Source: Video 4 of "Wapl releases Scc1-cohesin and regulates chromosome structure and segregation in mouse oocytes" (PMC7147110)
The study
The authors ask what the cohesin-release factor Wapl and the cohesin subunit Scc1 do in mouse oocytes. They delete floxed genes during oocyte growth with Zp3-Cre and film oocytes going through meiosis I.

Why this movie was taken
It shows a Wapl fl/fl Scc1 fl/fl oocyte, the control without Cre (both genes intact), for comparison with Wapl Scc1 double-knockout and Wapl knockout oocytes. Fully grown oocytes were injected with mRNA for H2B-mCherry (magenta, chromosomes) and 2×EGFP-CENP-C (green, centromere marker), then released from prophase arrest by washing out IBMX. Single panel; the grey background is probably transmitted light (not stated). Live confocal imaging at 37°C, 63× water objective, 11 slices 2 µm apart, one stack every 20 min; whether a slice or projection is shown is not stated. A macro tracked the chromosomes during imaging. Playback is 5 frames/s; some file frames are repeats. No clock or scale bar is visible in the two frames supplied.

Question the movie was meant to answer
How do the chromosomes of a control oocyte behave during the first meiotic division?

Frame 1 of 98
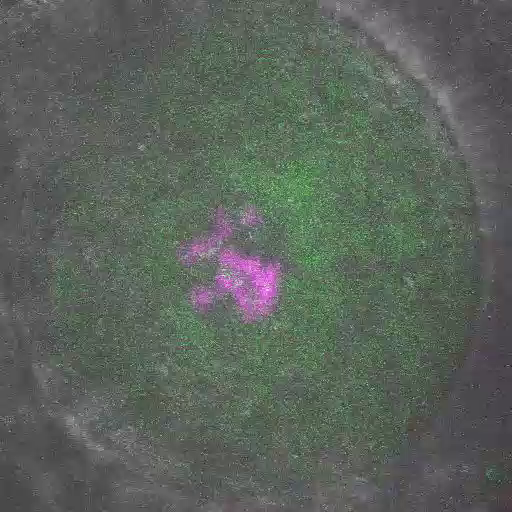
This fully grown mouse oocyte is leaving prophase arrest and has not yet aligned its chromosomes. H2B-mCherry shows condensed chromatin near the middle of the cell, with one large irregular clump and several smaller bodies beside it. There is no ordered plate, which fits a stage around nuclear envelope breakdown or early prometaphase I, although neither the envelope nor the spindle is labelled. 2×EGFP-CENP-C should mark centromeres, but here most of its signal is diffuse in the cytoplasm and I cannot resolve convincing centromere spots. The protein is probably in excess, and noise may hide the bound fraction.

From other work, a mouse oocyte carries 20 bivalents, homologous pairs held together by crossovers and by cohesin along the arms. Washing out IBMX lets cAMP fall and Cdk1 become active. The spindle then bi-orients the bivalents, and separase cleaves Rec8 on the arms so that homologs part, one set going into a small polar body. Cohesin near the centromeres is protected and keeps sister chromatids joined.

Without Cre, this oocyte keeps both Wapl, which releases cohesin from chromatin, and Scc1, the subunit of the other cohesin complex. Its division is the baseline for judging the knockouts.

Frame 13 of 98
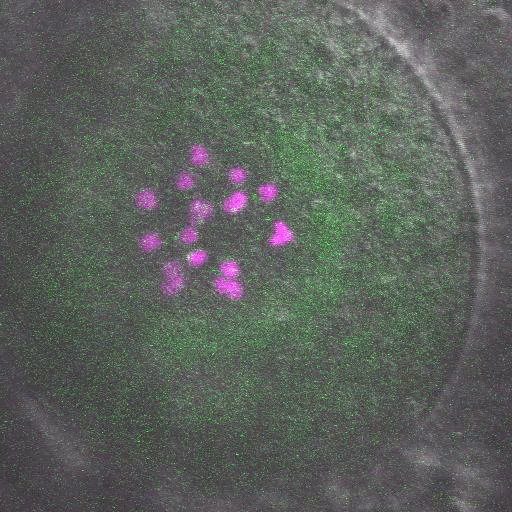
The oocyte is separating its condensed chromosomes from one another and spreading them out, as expected in early prometaphase I. The H2B-mCherry clump first opens around a chromatin-poor centre. The ring then breaks up, leaving about 14 compact bodies, a few still touching, over a wider area. Most are probably intact bivalents; the shortfall from 20 could reflect overlap or chromosomes outside the imaged plane. This is not homolog segregation: there are no two sets moving apart, and no plate has formed.

In other mouse oocytes, which lack centrosomal centrioles, microtubules nucleated from many sites form a ball that carries chromosomes to its surface before it becomes bipolar. A similar ball probably clears the centre here, but tubulin is unlabelled.

Faint 2×EGFP-CENP-C specks appeared beside the chromosomes, often on the ring's inner edge, so some centromeric signal is now detectable. Centromeres facing inward would fit early kinetochore engagement with that ball, though the noise prevents assigning specks to individual bivalents or judging bi-orientation.

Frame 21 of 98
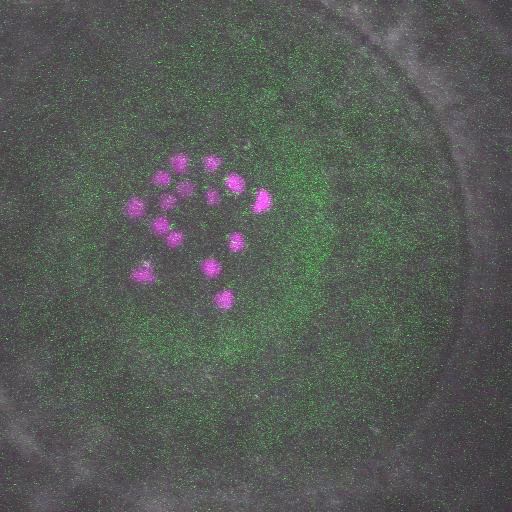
The oocyte remains in prometaphase I and keeps rearranging its chromosomes without gathering them into a plate. The H2B-mCherry bodies first shuffle within about the same area, and touching ones on the side away from the nearby cortex come apart as distinct chromosomes. The last step is the largest: several bodies near the middle are gone, leaving about 15 compact bodies, many in an arc around an emptier centre. Focus also shifted then, so some of this may be a different plane through the set. The clearing would fit bivalents riding on the outside of a microtubule mass, with little sign yet of a bipolar spindle aligning them.

Faint 2×EGFP-CENP-C specks still lie beside several chromosomes, often toward the interior, which supports the earlier reading without showing stable bi-orientation. The compact bodies show no splitting into two sets, consistent with cohesion still holding homologs together. The chromosomes have not clearly moved toward the cortex. The diffuse signal forms a crescent around them, perhaps reflecting how cytoplasm and organelles surround the spindle region.

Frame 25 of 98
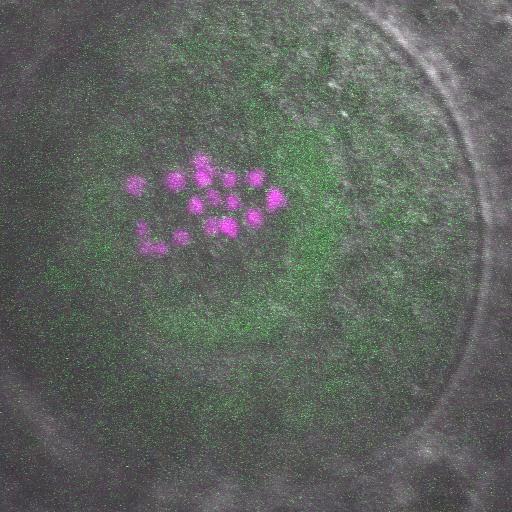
The oocyte is starting to draw its bivalents together, probably the beginning of congression. The H2B-mCherry bodies first pull in modestly on the side away from the earlier arc. The outlying chromosome there then joins the others or leaves the imaged plane, and the loose ring flattens into a broad, irregular band. The band is still several chromosomes deep, so it is not a metaphase plate. Focus shifted again, so part of the flattening could be a different view of the set.

Beside the band lies a chromosome-free zone, still bordered by the crescent of diffuse 2×EGFP-CENP-C. The microtubule mass probably occupies it and excludes organelles; if it is elongating into a bipolar spindle, bivalents would gather in a belt like this.

About 17 bodies are distinguishable, some touching. A lobed group at one end looks more open than before, but overlapping bivalents could explain that, and no two sets are parting. Centromere specks remain too faint to show bi-orientation.

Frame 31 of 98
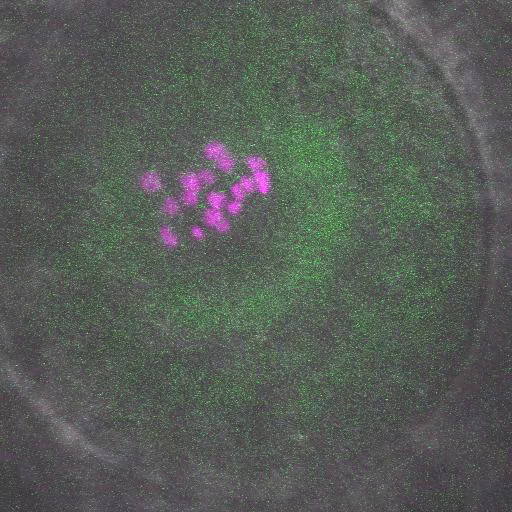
The oocyte is still in prometaphase I, crowding its bivalents closer together but not yet lining them up. The H2B-mCherry group has narrowed modestly along its length, and gaps have given way to touching chains, yet it remains several chromosomes deep. The area it spans has fallen by about a fifth since the belt appeared, so the gathering continues, although no plate has formed.

The chromosomes exchange positions between successive views. Two bodies lay in the chromosome-free zone partway through but not at the end, so bivalents may still be moving back and forth, although a focal shift could produce the same effect. This would fit kinetochores making and correcting attachments on a spindle that is still organising.

Several bodies now look elongated or two-lobed. Bivalents stretched by opposing pulls would look like this, but so would bivalents turned side-on or overlapping. No two sets are separating, and 2×EGFP-CENP-C remains too diffuse to show bi-orientation. Its crescent still borders the clear zone, consistent with a persistent spindle region.

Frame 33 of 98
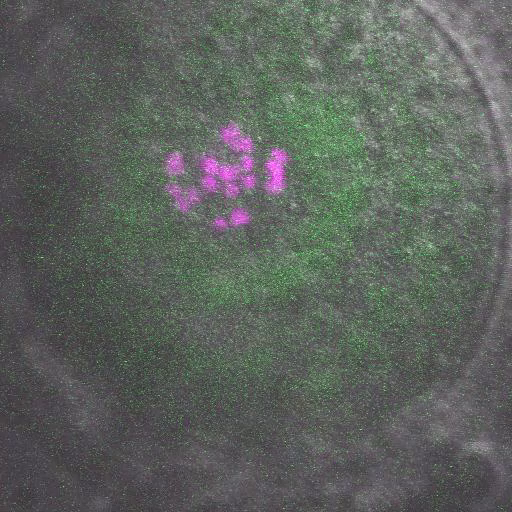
The oocyte is still in prometaphase I, reshuffling its bivalents within about the same area rather than aligning them. The chain that linked the middle of the H2B-mCherry group to the bodies nearest the crescent has opened. It leaves a compact row of about three bodies there, a cluster of about six in the middle, and smaller groups around them. The row is too small to be a plate, and it is not a segregating set, since the other chromosomes remain scattered and no matching set is moving the opposite way.

Bivalents probably keep sliding along the microtubule mass as kinetochores gain and lose attachments, although a changed focal plane could account for part of the regrouping. About 17 bodies are distinguishable and mostly compact, so the elongated shapes noted before have not developed into a general stretching of bivalents. The group keeps its distance from the nearby cortex once the cell's drift is allowed for, so there is no sign of spindle migration. 2×EGFP-CENP-C still cannot show bi-orientation.

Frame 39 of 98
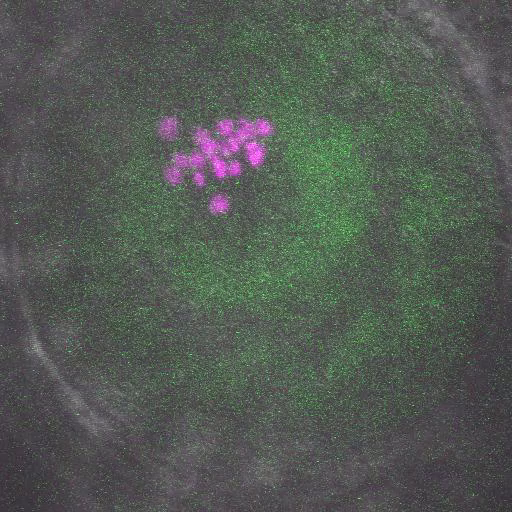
The oocyte goes on gathering its bivalents, now into an oblique belt, though it is still in prometaphase I. The H2B-mCherry bodies first regroup without aligning, and the row near the crescent breaks up, so it was a passing arrangement. Most then gather into a band two or three chromosomes deep, and this persists in the next view despite a focus shift. The area they span has fallen by about a seventh, continuing the earlier contraction of the group.

Three bodies lie off the band in the chromosome-free zone at first. Only one remains there at the end, with another isolated on the opposite side. The others may have joined the band or left the imaged plane. Bivalents lying on both sides of a belt would fit an elongating bipolar spindle with a few chromosomes not yet balanced between its poles, but the spindle is unlabelled. In other mouse oocytes, chromosomes gather in such a belt at the future spindle equator before the spindle elongates and stretches them (PMC12457643).

The bodies stay compact, with no two sets parting, so homologs are probably still joined. 2×EGFP-CENP-C still cannot show bi-orientation.

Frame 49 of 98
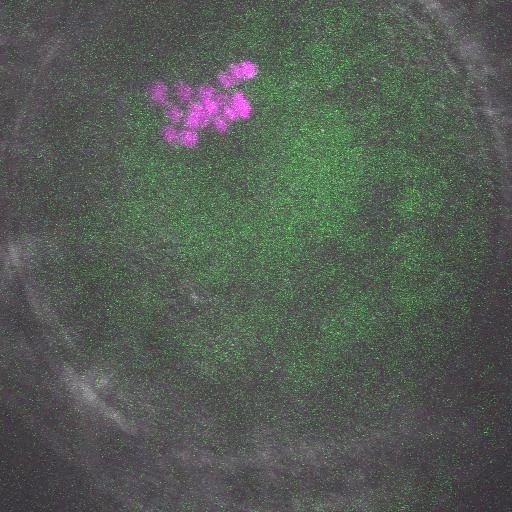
The oocyte tightens its belt of bivalents and holds it, probably bringing most of them to the equator of a bipolar spindle. The chromosome that sat alone in the clear zone probably joins the group, since a body then appears at the group's edge there and the zone empties. The H2B-mCherry band keeps its length and its oblique direction in every view, while its width shrinks by about a quarter and then settles about a sixth narrower than before. Single bodies stray at its ends, and by the close a row of about three stands off at one end, so a few bivalents are probably still balancing their attachments. The band is still two or three bodies deep; a plate viewed at an angle would look like this, and so would a late prometaphase belt.

The whole group also moves toward the nearby cortex, by roughly 8% of the cell's diameter once the cell's own drift is removed. This is probably spindle relocation, which in other mouse oocytes brings the spindle to the cortex before anaphase (PMC6168559), though focal changes limit the measurement.

About 15 bodies are distinguishable, many touching. The row of three has no matching set moving the opposite way, so it gives no evidence of homolog separation. Centromere orientation remains unreadable.

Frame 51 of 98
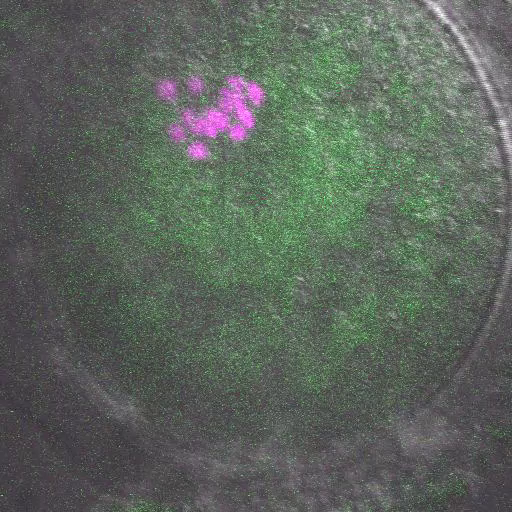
The oocyte holds its bivalents in the same compact, oblique group, while some of them change neighbours within it. The H2B-mCherry row of three that stood apart has probably rejoined the group, since that end is now a connected chain running into the central cluster. This supports reading it as a passing arrangement rather than a segregating set. Meanwhile two bodies on the side nearer the cortex and one on the interior side now stand more clearly apart. The group spans the same area as before, slightly shorter and slightly broader, so the gathering has been kept. Such exchange would fit a few bivalents whose kinetochores are still gaining and losing balanced attachments, although the focus has shifted and some bodies may have entered or left view.

About 14 compact bodies are distinguishable, several overlapping, with no two sets parting, so homologs are probably still held together by arm cohesion. The group keeps its place relative to the nearby cortex once the cell's drift is allowed for, so the recent shift toward it has been neither extended nor undone. 2×EGFP-CENP-C remains too diffuse to show centromere orientation.

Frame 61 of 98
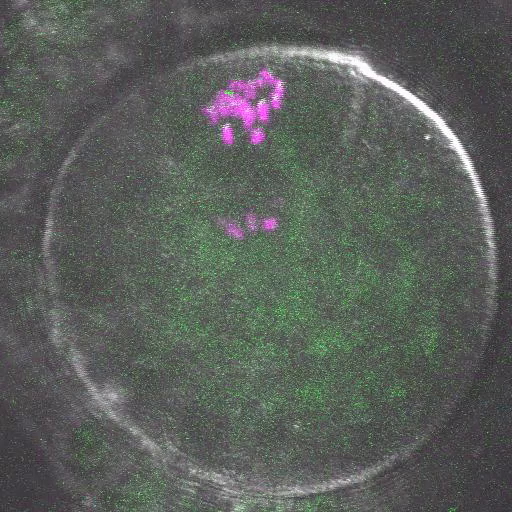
The oocyte has entered anaphase I and is pulling its homologs apart. The H2B-mCherry bodies first hold a compact oval array of roughly 18, along the same direction as the earlier belt, then appear as two groups, a larger one beneath the cortex and about four or five fainter bodies deeper inside. The split is abrupt, falling within the last step. Several chromosomes near the cortex carry brighter 2×EGFP-CENP-C signal at their cortex-facing ends, as expected if centromeres lead and arms trail. APC/C has probably freed separase to cleave arm Rec8.

The sets part along a line about 65–80° from the long axis of the array. That is what a metaphase plate seen at an angle would do, so the belt was probably this plate or its forerunner. Just before the split the array lies about seven-tenths of a radius from the cell centre, against about a fifth at the start, which fits spindle relocation toward the cortex before anaphase.

The focus changed at the split, and the oocyte or spindle may have turned. The inner set is probably only partly in focus, so the unequal numbers do not show missegregation. No polar body or furrow is visible yet.

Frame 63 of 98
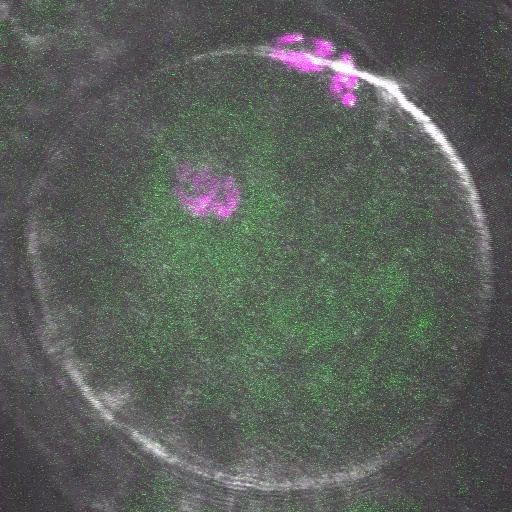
The oocyte is carrying its homolog sets further apart, in late anaphase or telophase I, and is probably starting to extrude its first polar body. The gap between the H2B-mCherry groups grows from about a quarter to over a third of the cell's diameter, as expected once arm cohesion has gone and the spindle elongates. The outer set now straddles the cell outline, with several bodies beyond it. That suggests the membrane is bulging around them, though no furrow or separate polar body is clear, and chromatin and outline may come from different depths. In other mouse oocytes the spindle is driven further into the cortex after anaphase onset, which makes it protrude (PMC6168559).

The inner set has become a rounded, lobed mass, much larger than the few bodies seen before. This supports the view that the earlier inequality came from focus; the sets still cannot be counted. The division axis has tilted, so the spindle or oocyte probably turned.

2×EGFP-CENP-C spots remain on several bodies of the outer set, but at no consistent end. With the axis tilted, this neither confirms nor weakens the earlier sign of centromeres leading.

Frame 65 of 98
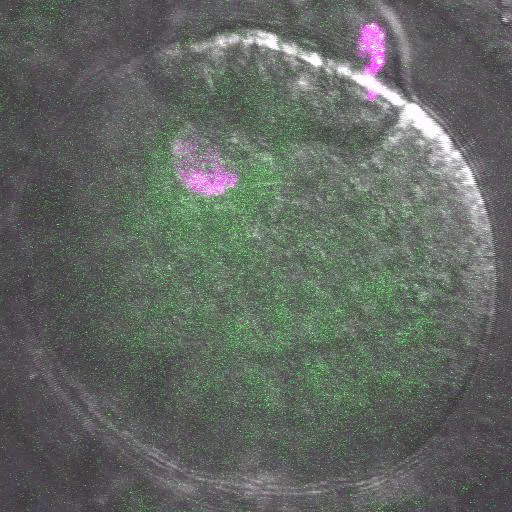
The oocyte is extruding its first polar body, packing one homolog set into it and keeping the other. The outer H2B-mCherry set has gone from separate bodies straddling the cell outline to an elongated, mostly fused mass beyond it. A curved membrane now rises from a notch in the oocyte surface beside this mass. This supports the bulge I suspected, although I cannot tell whether the actomyosin ring has closed.

The retained set has condensed into a smoother, crescent-shaped mass, and the gap has widened to over two fifths of the cell's diameter. Chromosomes probably cluster as the anaphase spindle finishes elongating, though side-on viewing could also make them merge.

One small body of the outer set still lies just inside the oocyte outline, joined to or overlapping the rest. It is probably a trailing chromosome or a projection of the polar body over the oocyte; it does not establish missegregation. 2×EGFP-CENP-C remains diffuse, so sister centromere pairing cannot be judged.

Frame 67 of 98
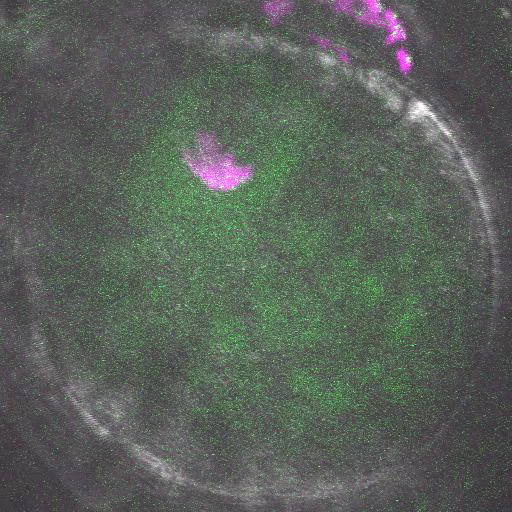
The oocyte has completed the homolog split. One set lies in the polar body and the other stays in the oocyte as a tight, still condensed mass, now slightly narrower and a little nearer the polar body. There is no sign of a nucleus re-forming, which fits the direct passage into meiosis II known from other mouse oocytes.

The polar-body set now appears as separate H2B-mCherry bodies spread around the extruded compartment, several in an arc along its outer side. The fused mass in my last note was therefore probably a partial or side-on view, though the chromosomes may also have spread as the spindle disassembled on that side. No body remains clearly inside the oocyte outline. Two faint ones lie at the boundary, so the apparent straggler probably followed its set or was a projection.

2×EGFP-CENP-C specks overlap several polar-body chromosomes, but pairing of sister centromeres cannot be read. The frame cuts off part of this set, so it cannot be counted, and closure of the cytokinetic ring is still unproven.

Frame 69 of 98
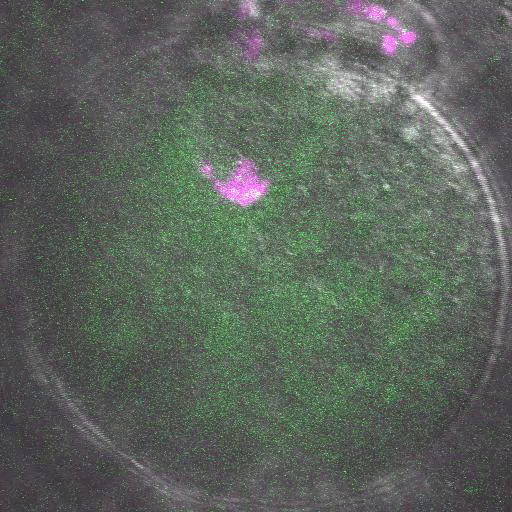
The oocyte is holding its retained homolog set in a condensed, clustered state, probably entering meiosis II while the polar body settles against its surface. The H2B-mCherry mass is now pointed and lobed, with one small body at its edge joined by a thin bridge. This probably means chromosomes are starting to loosen from the anaphase cluster as a second spindle assembles, though a tilted view would do the same. No round nucleus has formed. Allowing for cell drift, the mass sits slightly deeper, so its earlier small shift toward the polar body was not a trend.

The polar-body chromosomes remain dispersed and several now look rounder, with one group lying close to the boundary with the oocyte. Part of the polar body's outer membrane is clear, and the oocyte surface beneath it is broad and granular. That fits two apposed cells, but ring closure remains unproven.

2×EGFP-CENP-C specks on these chromosomes are no longer distinct, so sister centromere pairing remains unreadable.

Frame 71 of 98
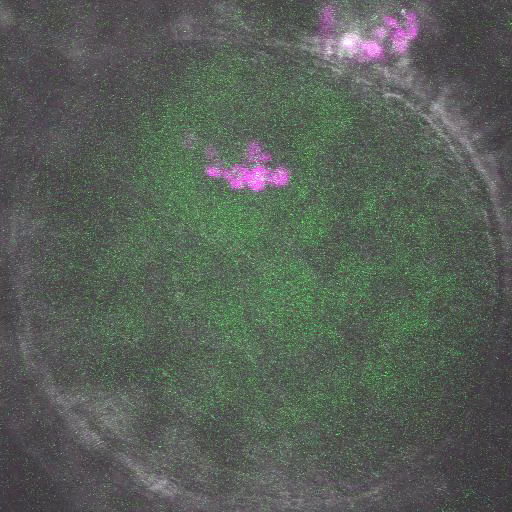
The oocyte is spreading its retained chromosomes out of the anaphase cluster, probably as a meiosis II spindle takes hold of them. The H2B-mCherry mass has opened into a row of about five touching, rounded bodies, with a dimmer pair on its cortex-facing side and one or two faint bodies beyond one end. This strengthens the loosening I suspected and, with no nucleus formed, the direct passage into meiosis II. The row could be an early plate, but a tilted view or a shifted focus could also produce it. The set still lies more than a quarter of the cell's diameter below the nearest cortex, deeper than the usual meiosis II spindle in other mouse oocytes.

The polar-body chromosomes now appear in a smaller group, possibly because some left view. The oocyte outline runs more continuously beneath them, supporting two separate cells without proving ring closure. 2×EGFP-CENP-C still cannot show whether sister centromeres remain paired.

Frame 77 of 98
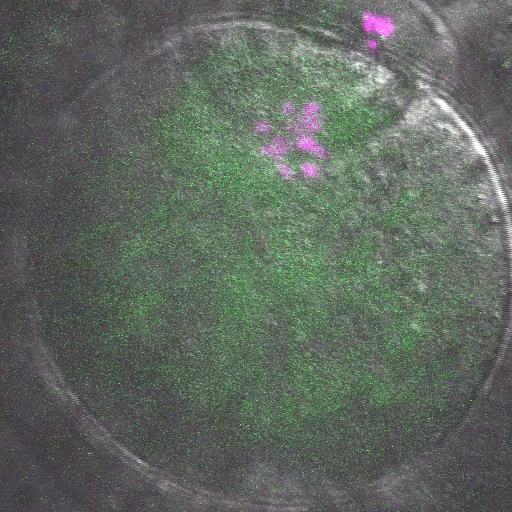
The oocyte is dispersing its retained chromosomes again rather than holding them in a line, probably while kinetochores re-form attachments on a meiosis II spindle. The H2B-mCherry row scatters into a few separate bodies, then returns as a loose cluster of about eight or nine, well short of the 20 dyads expected. The row I called a possible early plate was therefore transient or a side-on view. One body lay deeper, apart from the cluster, and is no longer seen; it may have rejoined or left focus. The set ends slightly nearer the cortex, but focal shifts make migration uncertain, and no nucleus has formed.

The polar-body chromosomes first overlap the oocyte's edge, some apparently inside it, then appear outside as a small clump. Projection explains this better than chromosomes crossing back. The clump now sits within a curved polar-body membrane above a continuous oocyte outline, strengthening the case for two separate cells. 2×EGFP-CENP-C still cannot show sister centromere pairing.

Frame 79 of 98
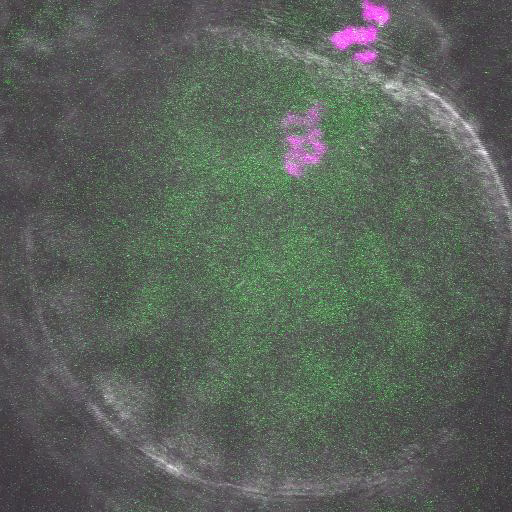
The oocyte is gathering its retained chromosomes together again, probably as a meiosis II spindle begins to align them. In one step, the loose H2B-mCherry cluster becomes a connected band about three-fifths as wide but almost as long, enclosing two small chromatin-poor gaps. It is still two or three bodies across, so congression is possible but a finished plate is not shown. A different focal plane or a tilted view could also narrow it.

The band runs inward from the cortex beside the polar body. In other mouse oocytes the meiosis II spindle usually ends up lying along the surface, with its plate at right angles to it, so this orientation would fit, though the spindle is unlabelled. The band lies slightly nearer the oocyte outline, but the focus shift leaves migration uncertain.

The polar-body set now shows three bright clumps, so the small clump seen before was only part of it. All lie outside the oocyte outline, again supporting two separate cells. 2×EGFP-CENP-C still cannot reveal sister centromere pairing.

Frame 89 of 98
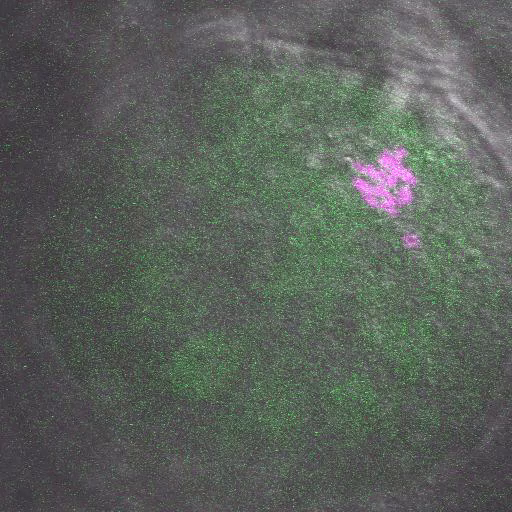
The oocyte keeps its retained chromosomes condensed and clustered, probably on a meiosis II spindle that has not finished aligning them. The H2B-mCherry band first packs into a tapered cluster, then broadens step by step into a rounded, lobed group with short arms pointing outward. This could be a plate turned toward face-on view, or a loosening cluster, so the narrow band in my last note is weak evidence for congression or spindle orientation.

One chromosome stays apart through several views, drawing slightly nearer before it disappears, and at the end a body lies on the opposite side. Dyads not yet balanced between two poles would fit, but I cannot tell whether these are the same chromosome. No two sets part, so sisters probably remain joined. In other mouse oocytes, Emi2 restrains APC/C at metaphase II.

The group has not clearly neared the cortex, but it shifts sideways beneath it by about a tenth of the cell's diameter while the polar-body chromosomes stay in place. Simple turning in the plane of view would have carried both, so the spindle probably slid or rotated under the cortex, or the oocyte rolled in depth. The polar-body chromosomes then fade and vanish, most likely leaving the imaged plane. 2×EGFP-CENP-C still cannot show sister centromere pairing.

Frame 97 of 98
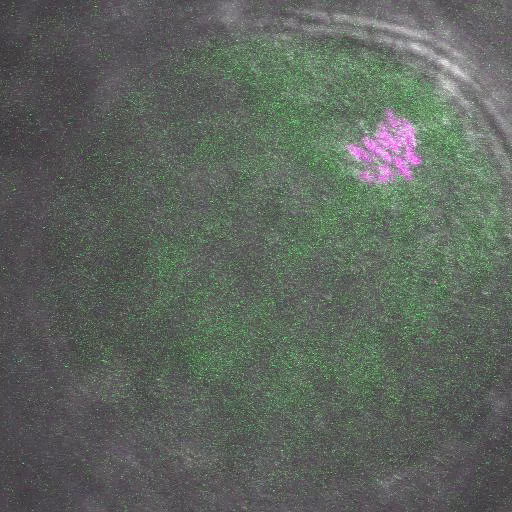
The oocyte is holding its retained chromosomes together in one condensed group, probably on a meiosis II spindle. The lone H2B-mCherry body probably rejoins, since a body next appears touching that end of the group and the outlier is gone, although focal loss is possible. The group then becomes irregular, with bodies jutting from it, before opening into a rosette of elongated chromosomes that point outward. It ends as a compact fan with no outliers.

A metaphase II plate viewed along the spindle axis could look like this rosette, with centromeres inside and arms outside. This favours the face-on plate over the loosening cluster I considered last time, but 2×EGFP-CENP-C cannot confirm it.

No two sets part and no nucleus forms, which fits dyads waiting in metaphase II arrest. As a baseline, this control made one clear homolog division and kept its remaining chromosomes together. Sister cohesion and exact chromosome number remain unmeasured, and the polar body is still out of view.

